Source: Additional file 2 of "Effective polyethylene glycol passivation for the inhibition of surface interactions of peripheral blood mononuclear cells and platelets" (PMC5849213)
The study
The authors coat glass cover slips and film freshly isolated human peripheral blood mononuclear cells (PBMC, which include lymphocytes and monocytes) on them in serum-free medium, to test how the coating affects unspecific interactions between cells and surface. The main coating tested is polyethylene glycol; other surfaces serve as controls.

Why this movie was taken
It is one of the control surfaces, a cleaned glass cover slip with covalently bound bovine serum albumin (BSA), a protein used to block unspecific binding in other assays. The PBMC come from EDTA-treated donor blood; the preparation also contains residual platelets. Single panel, bright field, no stain or fluorescent marker, 63x oil objective, 37°C and 5% CO2. The cell suspension was added to the chamber shortly before filming. The printed clock runs from 0h3m4s to 1h2m24s, which works out at about 8 s per distinct frame. Scale bar 10 µm.

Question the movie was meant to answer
How do PBMC and platelets behave on a BSA-coated surface over about the first hour; do they attach, change shape or move, and do all cells behave alike?

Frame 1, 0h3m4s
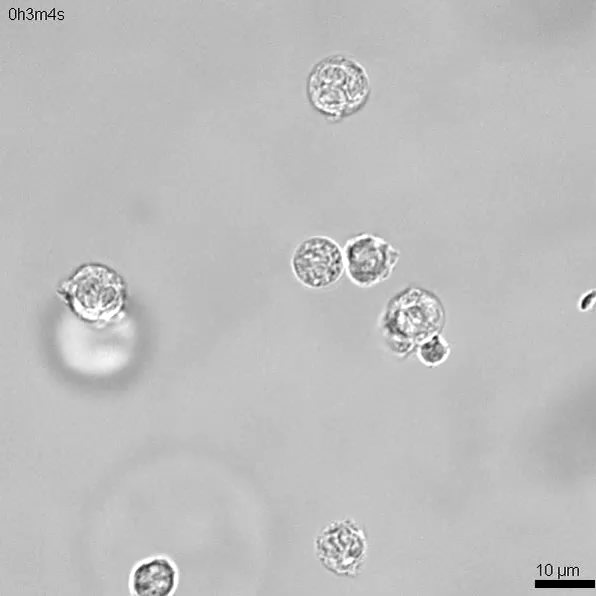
These are human mononuclear leukocytes, lymphocytes and monocytes, with residual platelets, settling from suspension onto glass carrying covalently bound albumin. In blood, they are kept rounded and non-adherent by a contractile actin cortex and largely inactive integrins. When receptors engage a surface or activating signals arrive, integrins can bind, actin polymerisation pushes out lamellipodia, and the cell flattens or crawls. Platelets, through their own integrins, can stick and spread within minutes. Albumin offers few specific integrin ligands and there is no serum to supply fibronectin or fibrinogen, so the movie tests whether this "blocked" surface really stays inert, and for which cell types.

At three minutes the population is freshly landed and mostly round, about 8–10 µm across, with no obvious spread lamella; defocused shapes are probably cells still sinking. The cells already differ. One of a touching pair is smooth and granular, while its neighbour has a pointed protrusion, and others carry small blebs or ruffles, suggesting an active cortex. The larger, textured cells are probably monocytes and the smaller ones lymphocytes, but without markers this is a guess. A roughly 5 µm body touching one large cell and a smaller one at the field edge could be platelets. One frame cannot distinguish attachment from resting.

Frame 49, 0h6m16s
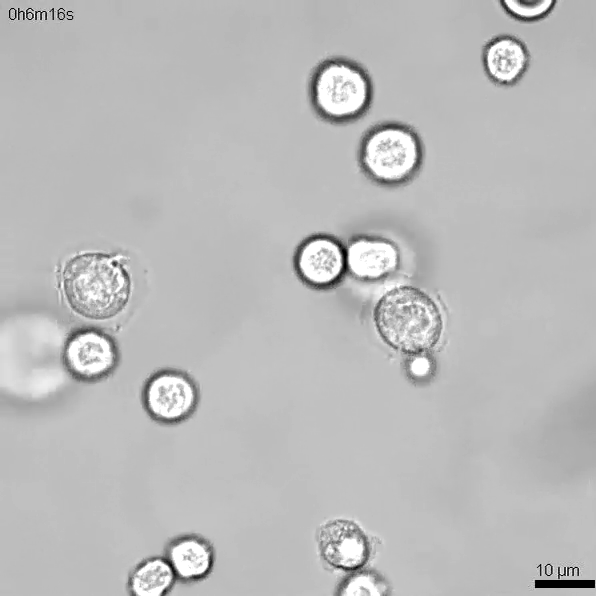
Two of the larger cells have switched from resting on the albumin to spreading over it, so this surface is not inert for all cells. The cell carrying the small body goes first, rounding up with a dark outline at about 3.5 min and showing a thin skirt around its body by about 4 min; the large cell on the opposite side of the field follows about a minute later. Actin polymerisation probably drives these lamellae. Monocytes are likely, since in other work their integrin αMβ2 binds denatured proteins (PMC7073085), but whether this albumin is denatured, and which receptor acts here, are guesses.

Newcomers confirm that the blurred shapes were sinking cells. Most cells stay round. The pointed cell of the touching pair keeps reshaping its surface without spreading. Refocusing, probably toward the glass, makes the round cells look bright while the spread cells stay sharp, consistent with flattening. The small body moves off its host at 3m36s–4m8s but stays joined by a thin stalk and then returns, so the two are tethered by cell–cell adhesion. The lowest central cell has a fine fringe, possibly early spreading.

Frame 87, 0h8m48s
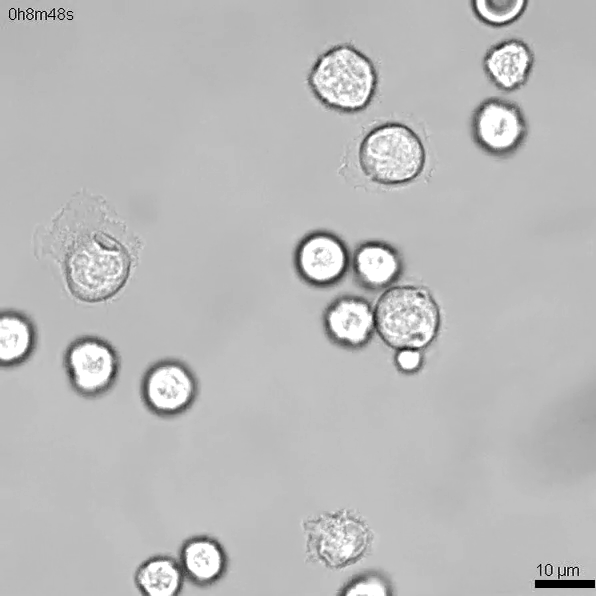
Spreading on the albumin is now recruiting more of the large cells, but it is cyclic rather than a one-way flattening. The uppermost large cell extends a broad, thin lamella all round by about 7 min, flattens, then draws it in and is compact again by 8m48s. Its neighbour starts with a small ruffle on one side at about 7 min and carries a full skirt by 8m24s. Actin polymerisation probably outruns adhesion here, so weakly anchored edges are pulled back by myosin and membrane tension.

The left cell, second to spread, loses its narrow skirt, ruffles at one edge, then sends out a one-sided fan, a sign of polarisation, though its body has barely moved. The central cell, which spread first, also withdraws its fringe. The lowest cell's fringe was indeed early spreading; it stays ragged and ruffled.

The small body again pulls away from its host and returns, and a thin strand joins them at 6m48s–7m12s, so the tether holds. Most smaller cells, including newcomers, change shape but form no lamella, fitting probable lymphocytes.

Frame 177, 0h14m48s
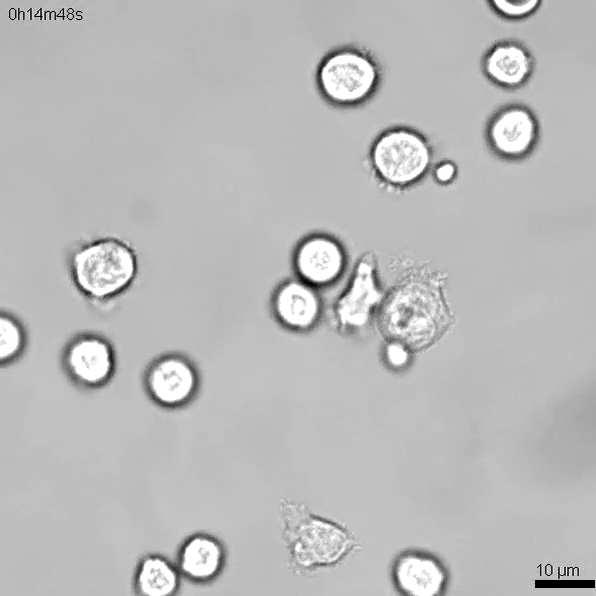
The large cells, probably monocytes, now diverge in how well they hold their spread edges on the albumin. The left cell loses its one-sided fan, re-extends on the opposite side at about 12m48s and is nearly round by 14m48s, so its polarity does not persist. The uppermost cell also respreads at about 12 min and rounds up again, while its neighbour makes only small ruffles. The central cell builds a full lamella by about 12 min and keeps it. The lowest cell stays flat and becomes wedge-shaped, with a ruffled front and tapered rear, but advances little. Adhesion probably now resists myosin contraction in these two.

The pointed partner of the touching pair, so far merely flickering, pushes a blurred lobe over the central cell's edge from about 13m36s and within a minute is elongated with a pointed tip. Contact may trigger this, but the central lamella had already reached it at about 12 min without such a response, so the timing is only suggestive.

A newly landed body, probably a platelet, drifts to a large cell without spreading, suggesting weak attachment to the surface.

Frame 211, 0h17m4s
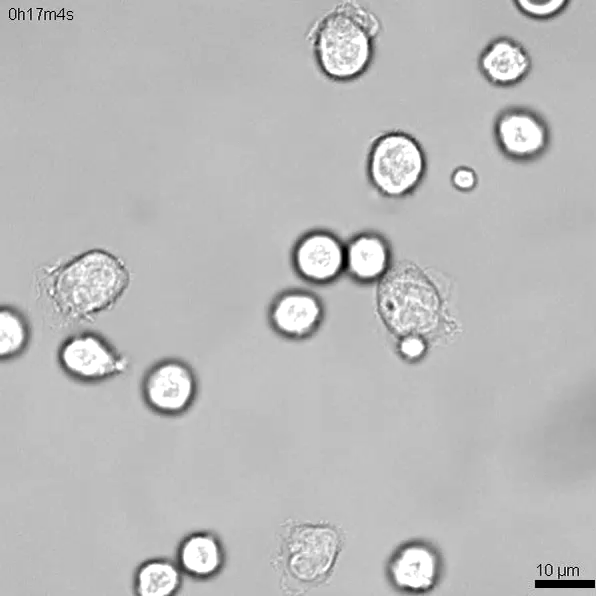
The spreading cells now turn protrusion into displacement. The uppermost large cell, which earlier spread and rounded up in place, builds a ruffled lamella on one side from about 15m36s. Its body then elongates behind that front and moves about 5 µm, mostly after 15m52s. Enough traction probably now forms under the front for myosin to pull the body forward. The left cell also flattens behind a new one-sided fringe, while its body shifts slightly that way. The central cell stays spread but swaps its leading lobe for one on the opposite side, and the lowest loses its wedge, so polarity remains unstable.

The elongated smaller cell squeezes between its round neighbour and the central cell. It is pinched into an hourglass at 15m36s–15m52s, then round on the far side by 16m24s, suggesting amoeboid, contraction-driven movement needing little adhesion.

Another small cell forms a knobbed tip without evident contact, weakening contact as a necessary trigger. The probable platelet drifts away from the large cell, still unspread.

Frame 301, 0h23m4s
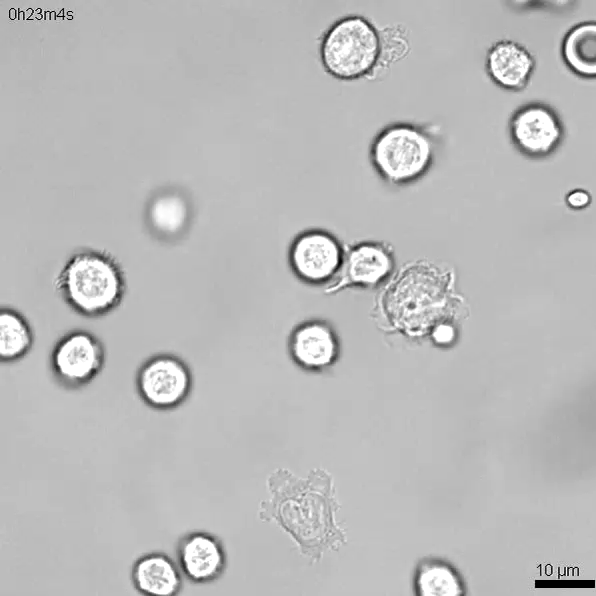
The albumin lets the large cells move, but only the lowest one now travels far. It crawls about 7 µm, fastest after about 21 min, as its ruffled lamella broadens into several thin lobes and its body flattens. Probably its protrusions now hold long enough for myosin to draw the body forward. The other large cells keep cycling: the left one elongates by 18 min, rounds up at 19m4s, partly respreads, then rounds again amid fine spikes, possibly retraction fibres. The uppermost swaps its front for a fan on another side, and its body hardly advances.

The amoeboid small cell shows how little surface grip it needs. It climbs away from its round neighbour, branches into several processes, lifts out of focus at about 20–21 min, then settles back. Contacts with both neighbours may anchor it.

The free platelet drifts some 19 µm, turning and unspread, so it is evidently not attached. The central cell's small body stays with its host.

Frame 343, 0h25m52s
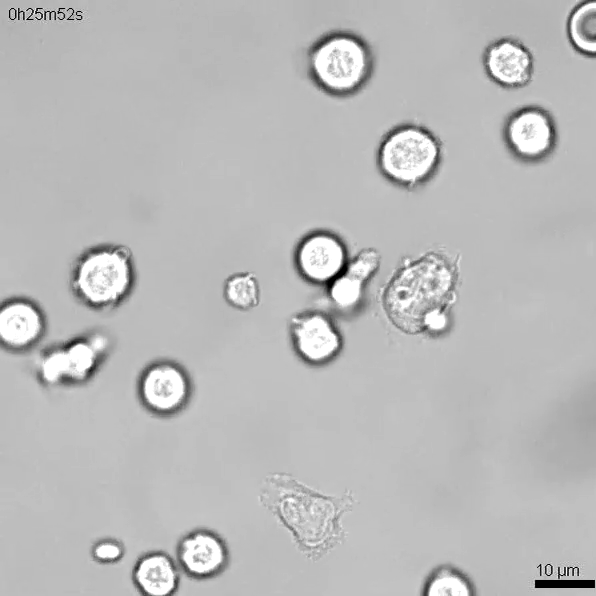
A second small cell, below the left large cell, now takes on the amoeboid shape, and it does so without touching a spread cell, further weakening contact as a necessary trigger. It forms knobs at about 24 min, elongates by 24m56s, then pinches into bright, partly defocused lobes by 25m52s. Cortical contraction probably squeezes the cytoplasm through a narrow waist; its mostly blurred outline suggests part of it is off the glass. The first amoeboid cell stays wedged beside its round neighbour, brushes the central cell at 24m0s and ends as an hourglass, with little net travel.

The large cells lose ground: the uppermost withdraws its fan, briefly extends another elsewhere and rounds up, as does its neighbour. The central cell narrows its lamella into an oval, while the lowest merges its lobes into a broad sheet but hardly advances.

A roughly 5 µm body, probably a platelet, has come into focus between the clusters. It develops small spikes, suggesting activation, yet drifts about 9 µm, so it is not firmly attached.

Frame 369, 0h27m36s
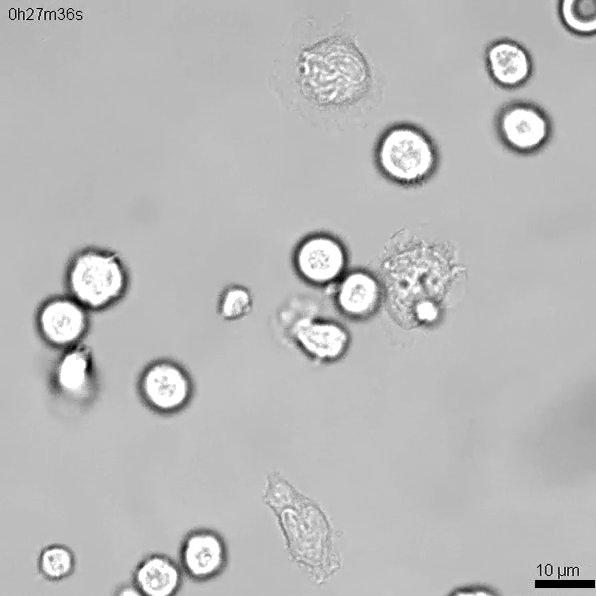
The uppermost large cell respreads, showing that its earlier rounding was a reversible pause. A blurred protrusion pushes out from one side by 26m32s, probably above the glass. Ruffles then reach the albumin at about 27m4s, and within 30 s the body flattens inside a lamella that runs all round. Weak anchorage probably needs a first foothold before actin-driven spreading can take over. The central cell also re-extends ruffles, while the lowest narrows from a sheet into a spindle with little travel.

The first amoeboid cell completes another squeeze. Its contents shift into the far lobe by 26m48s, a thin tail trails, then it rounds up between its neighbour and the central cell. Cortical contraction probably drives this flow. The small cell below it then throws out blurred lobes by 27m36s, a third amoeboid cell. The one on the left branches and pivots, partly off the glass, beside a round cell that shifts about 7 µm to touch the large cell, by drift or by pulling.

Probable platelets still drift unspread.

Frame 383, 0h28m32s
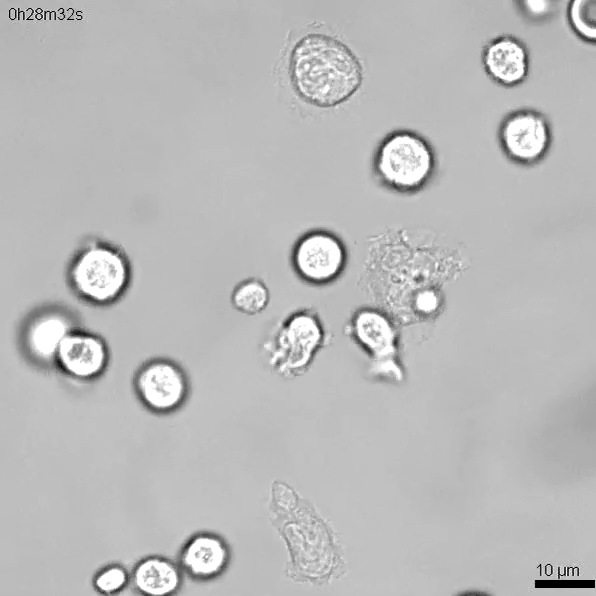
Small cells, probably lymphocytes, now show that amoeboid movement depends little on holding the albumin and can disturb their neighbours. The left amoeboid cell gathers its lobes and rounds up in focus by 28m8s. The round cell beside it leaves the large cell and blurs while still touching it, so it was probably lifted off the glass by pushing or pulling, although weak attachment and flow could contribute. The first amoeboid cell leaves its round neighbour and slides about 7 µm along the central cell's edge, then pushes out a pinched, knobbed lobe. The third separates from the group, trails a thin process and re-forms ruffles, probably through renewed cortical contraction and actin protrusion.

The central large cell spreads wider, partly into the space just vacated, while the uppermost narrows its lamella and regains a smooth outline. The lowest barely moves.

The probable platelet between clusters sprouts spikes at 27m52s, then loses most of them, so its activation looks transient. Another drifts about 10 µm to a small cell, still unspread.

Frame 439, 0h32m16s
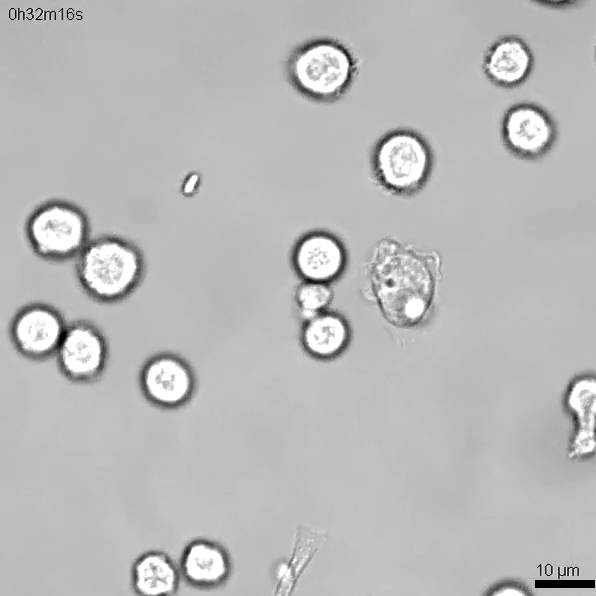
The albumin now shows two outcomes for the large cells: grips fail in place, or they support travel. The uppermost cell draws in its lamella by 29m12s and is round again within another half-minute, and the central one contracts into an oval with folded ruffles. The lowest instead crawls largely out of view, trailing a narrow, flared process. Its rear probably still sticks while myosin hauls the body forward.

The first amoeboid cell leaves the central cell and covers about 35 µm, nearly 10 µm/min, branching, elongating and ending as an hourglass. Its shape changes and the nearby stationary round cells suggest active migration, but a free platelet drifts roughly the same way, so flow may help. The third amoeboid cell lifts partly, then rounds up on the glass by 32m16s, with the once-spiky probable platelet between it and its round neighbour.

On the left, the lifted round cell settles back by 30m24s, so its detachment was reversible. The drifting platelet tumbles from edge-on to face-on and back, a disc shape typical of resting platelets.

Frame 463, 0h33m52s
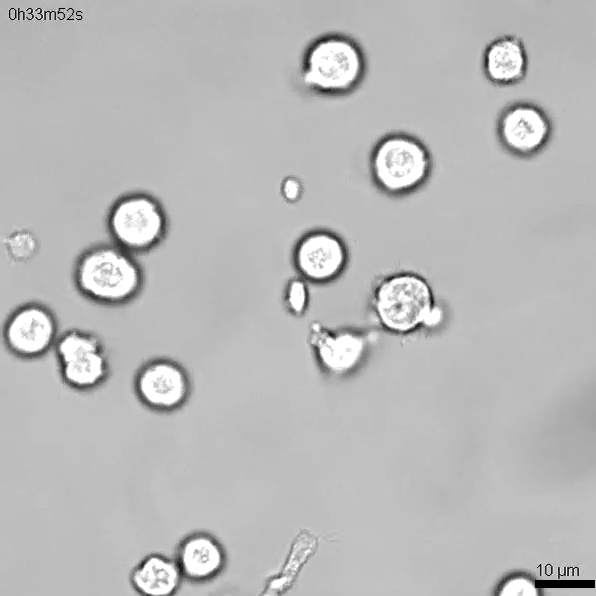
Almost all the large cells have now let go of the albumin, while small cells keep deforming with little grip. The central cell withdraws its remaining ruffles by about 33m4s and is round with a dark outline soon after, probably because contraction again beat weak adhesion. A bright body now bulges from its edge, either its small companion or a bleb. The uppermost cell sends out a thin, blurred process without respreading. The lowest is the exception: its process in view stays about 3 µm wide with the end nearly in place, while fine fibrils project from one corner, so its hold there has not failed.

On the left, one round cell swings about 13 µm around its large neighbour without losing contact, suggesting that cell–cell adhesion outlasts grip on the glass. A free platelet drifts about 17 µm the same way, so flow probably helps; this also weakens the case that the first amoeboid cell, now out of view, crawled unaided.

The third amoeboid cell re-forms knobs and blurred processes, and another on the left pinches into two lobes, both probably through cortical contraction. The once-spiky platelet flips as a smooth disc, supporting reversible activation.

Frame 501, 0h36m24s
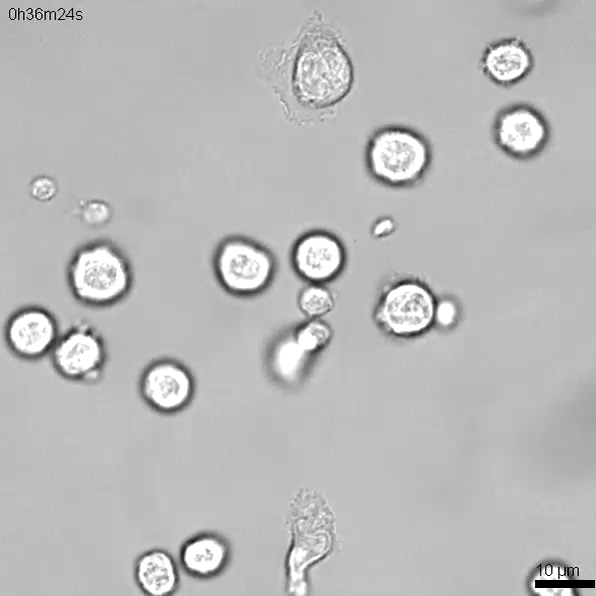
Two large cells, probably monocytes, regain hold of the albumin, so their earlier retreats were pauses. The uppermost draws in its bulge, shows a first ruffle at about 35m4s, is ringed by lamella 30 s later, and by 36m24s has a flattened body with its lamella widest on one side. The lowest cell's process, which I had read as a retracting rear, instead fans into a ruffled lamella and advances about 7 µm back into view. Actin-driven protrusion has probably turned it into a new front. The central cell stays round; the body at its edge now looks separate, favouring its companion over a bleb.

The third amoeboid cell lifts largely off the glass, then extends a knobbed process that meets the once-spiky platelet, suggesting a cell–cell foothold.

On the left, the cell that swung round its large neighbour detaches and travels about 19 µm, so that adhesion was temporary. It deforms on the way, but free platelets drift similarly, so flow probably carries much of it.

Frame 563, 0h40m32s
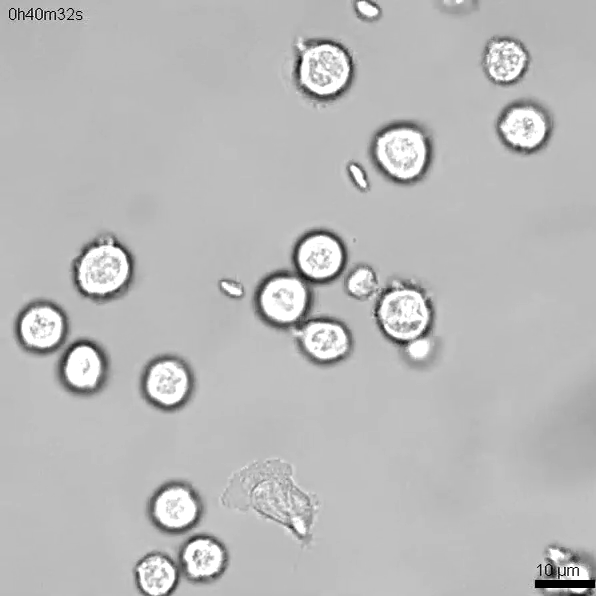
The lowest large cell, probably a monocyte, now crawls with a distinct front and rear, while the other large cells fail to hold a grip on the albumin. It hauls in its tail by 37m4s, swings its front to one side after about 39 min, and advances about 8 µm behind a broad, thin fan, leaving a tapered rear. Actin polymerisation probably drives the front while myosin retracts the rear. The uppermost cell loses its lamella and rounds by 37m44s, and the left one only ruffles briefly.

The third amoeboid cell settles back and rounds on the glass. The travelling cell lodges between it and a round neighbour, becomes lobed, then rounds up. The central cell's companion swings around its host, and the once-spiky platelet tumbles over to that host.

A newcomer crosses about 25 µm in two minutes, round and without a lamella, which is faster than the still-unspread platelets nearby (about 7–9 µm/min). Flow can therefore carry a passive cell about as fast as the first amoeboid cell went, and could account for much of its 35 µm journey.

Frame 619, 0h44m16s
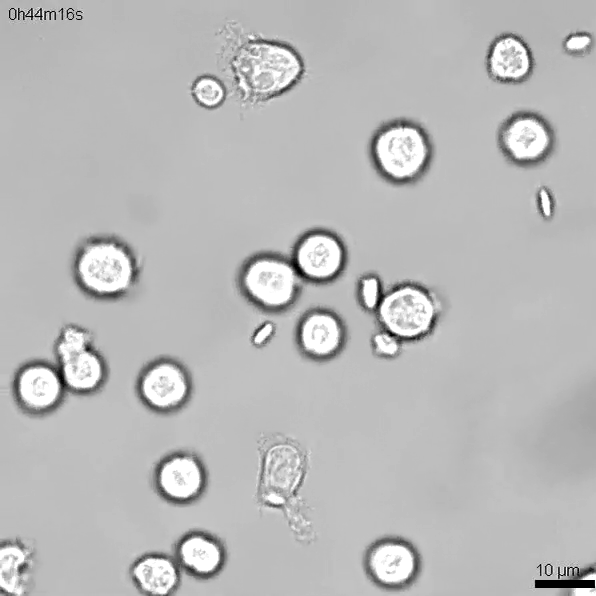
The albumin now gives the uppermost large cell, probably a monocyte, enough grip for its clearest crawl so far. It ruffles by 41m12s and by 42m24s has a thin lamella on one side and a small tail opposite. Its body then advances about 9 µm in two minutes, leaving a smooth, rounded rear. Actin polymerisation probably builds the front while myosin draws up the body. Free platelets and round cells drift the opposite way, so flow cannot explain this movement.

The lowest cell swings its front again and moves about 5 µm, narrowing to an oval with a ruffled, still-attached tail. A round cell touches its front, then slips past its rear, showing that contact need not produce lasting adhesion.

On the left, a small cell blebs, elongates by 42m24s and pinches into two lobes by 44m16s, while its round neighbour slides about 10 µm around it, pulled or carried. Drifting platelets still tumble without spreading; the central cell's companion becomes knobbed, possibly activated.

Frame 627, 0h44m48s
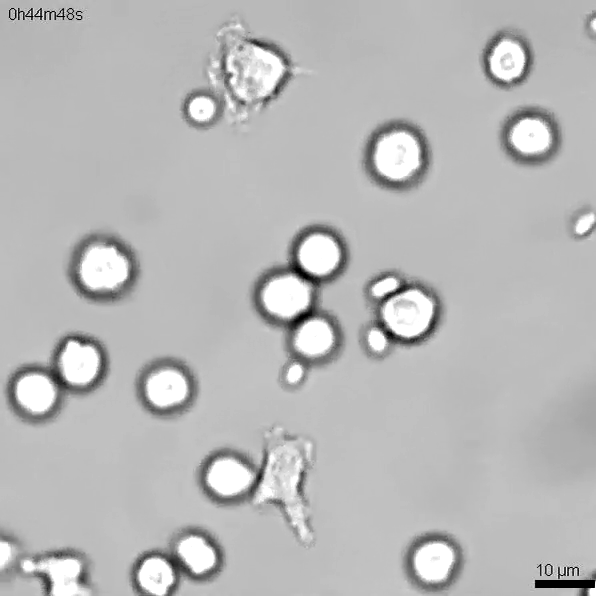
The uppermost large cell, probably a monocyte, keeps crawling on the albumin and now shows where its rear still holds. Its body advances another 2 µm or so behind a broadening ruffled lamella. The smooth rear tapers to a point with a thin fibre from about 44m24s, probably a retraction fibre left as myosin pulls the body off a lingering adhesion. Free round cells and platelets still drift the other way, so this is active traction.

The lowest large cell turns angular, with lobes at several corners, as though its single front has split. A round cell travels about 8 µm to it and becomes pointed at the contact. Another free cell moves nearly as far in the same direction, so flow probably delivered it and adhesion may follow.

On the left, the pinched small cell draws its extra lobe back within 30 s, showing that contraction-driven lobes are quickly reversible. A knobbed, elongated cell drifts in from the nearby field edge. The platelet companion looks smoother, but refocusing prevents judging its activation.

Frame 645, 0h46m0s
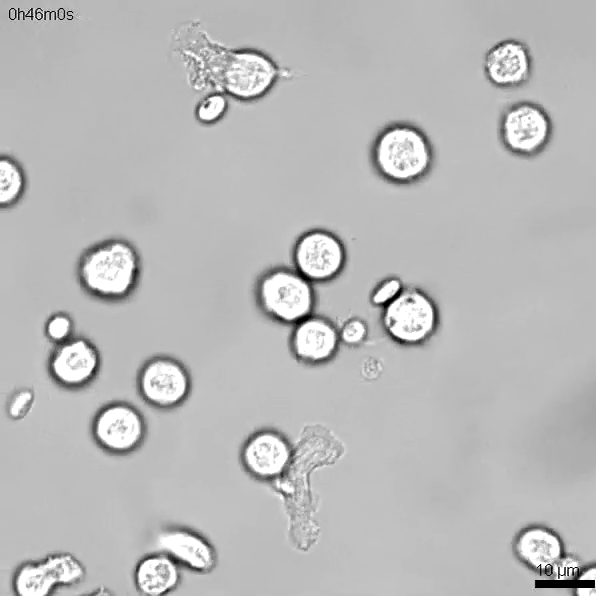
The uppermost large cell, probably a monocyte, now pushes its front out faster than it can bring up its body. Its ruffled lamella lengthens to a sheet about 9 µm beyond the body, while the rear point creeps forward only about 2 µm. The rear fibre stretches, its far end staying put until about 45m36s, then starts to shorten. Actin polymerisation probably continues while a lingering rear adhesion, now beginning to yield, resists myosin. The sheet still extends against the drift of free cells, one of which, a small round body, lodges against it.

The lowest large cell resolves its competing lobes by about 45m28s: it withdraws the lobe beside the round cell and bends toward a single curved front, its tail still anchored. The round cell loses its pointed contact but stays touching, so any adhesion is loose.

On the left, a round cell slides around its neighbour and drifts off, about 15 µm in all, whereas a probable platelet lodges against that neighbour. One central-cell companion detaches, blurs as it probably lifts, and settles by the three-cell cluster. A second free platelet ends pale and granular on the glass, possibly flattening, though refocusing makes this uncertain.

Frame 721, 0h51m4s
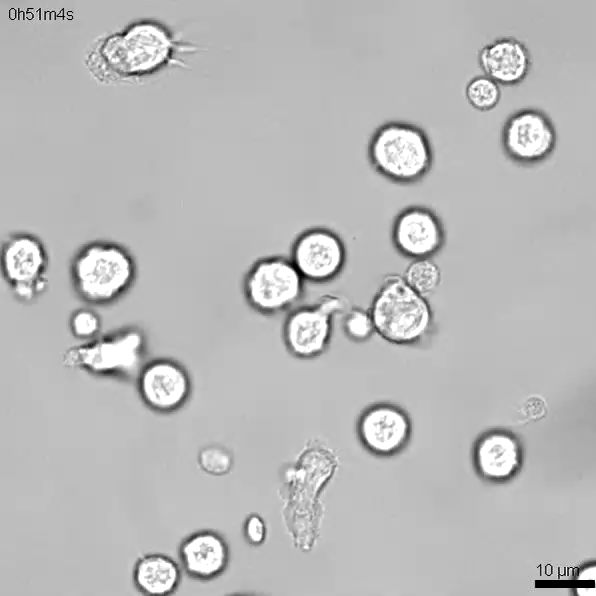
The uppermost large cell, probably a monocyte, now turns its stretched front into sustained crawling. Its body advances about 18 µm at a fairly steady rate, directly against the drift. It catches up with a lamella that has shortened by 51m4s, while the rear fibre lengthens and is finally replaced by several. Myosin has probably overcome the lingering rear adhesion, leaving retraction fibres.

The central cell loses its dark outline and shows a textured, teardrop-shaped body from about 50 min, probably renewed flattening. The lowest retracts its curved front but keeps its tail in place.

Two round cells pause against the lowest cell's front, then slip off with the flow, confirming loose contact. A newcomer drifts nearly 70 µm, still round.

On the left, the cell bearing the small body turns from round to elongated between 47m36s and 48m32s, then branches partly off the glass. One cluster cell also extends a blurred process.

The pale platelet was not firmly spread: it probably drifts about 28 µm, then stalls, turning edge-on and back, perhaps tethered by the thin thread visible at 51m4s.

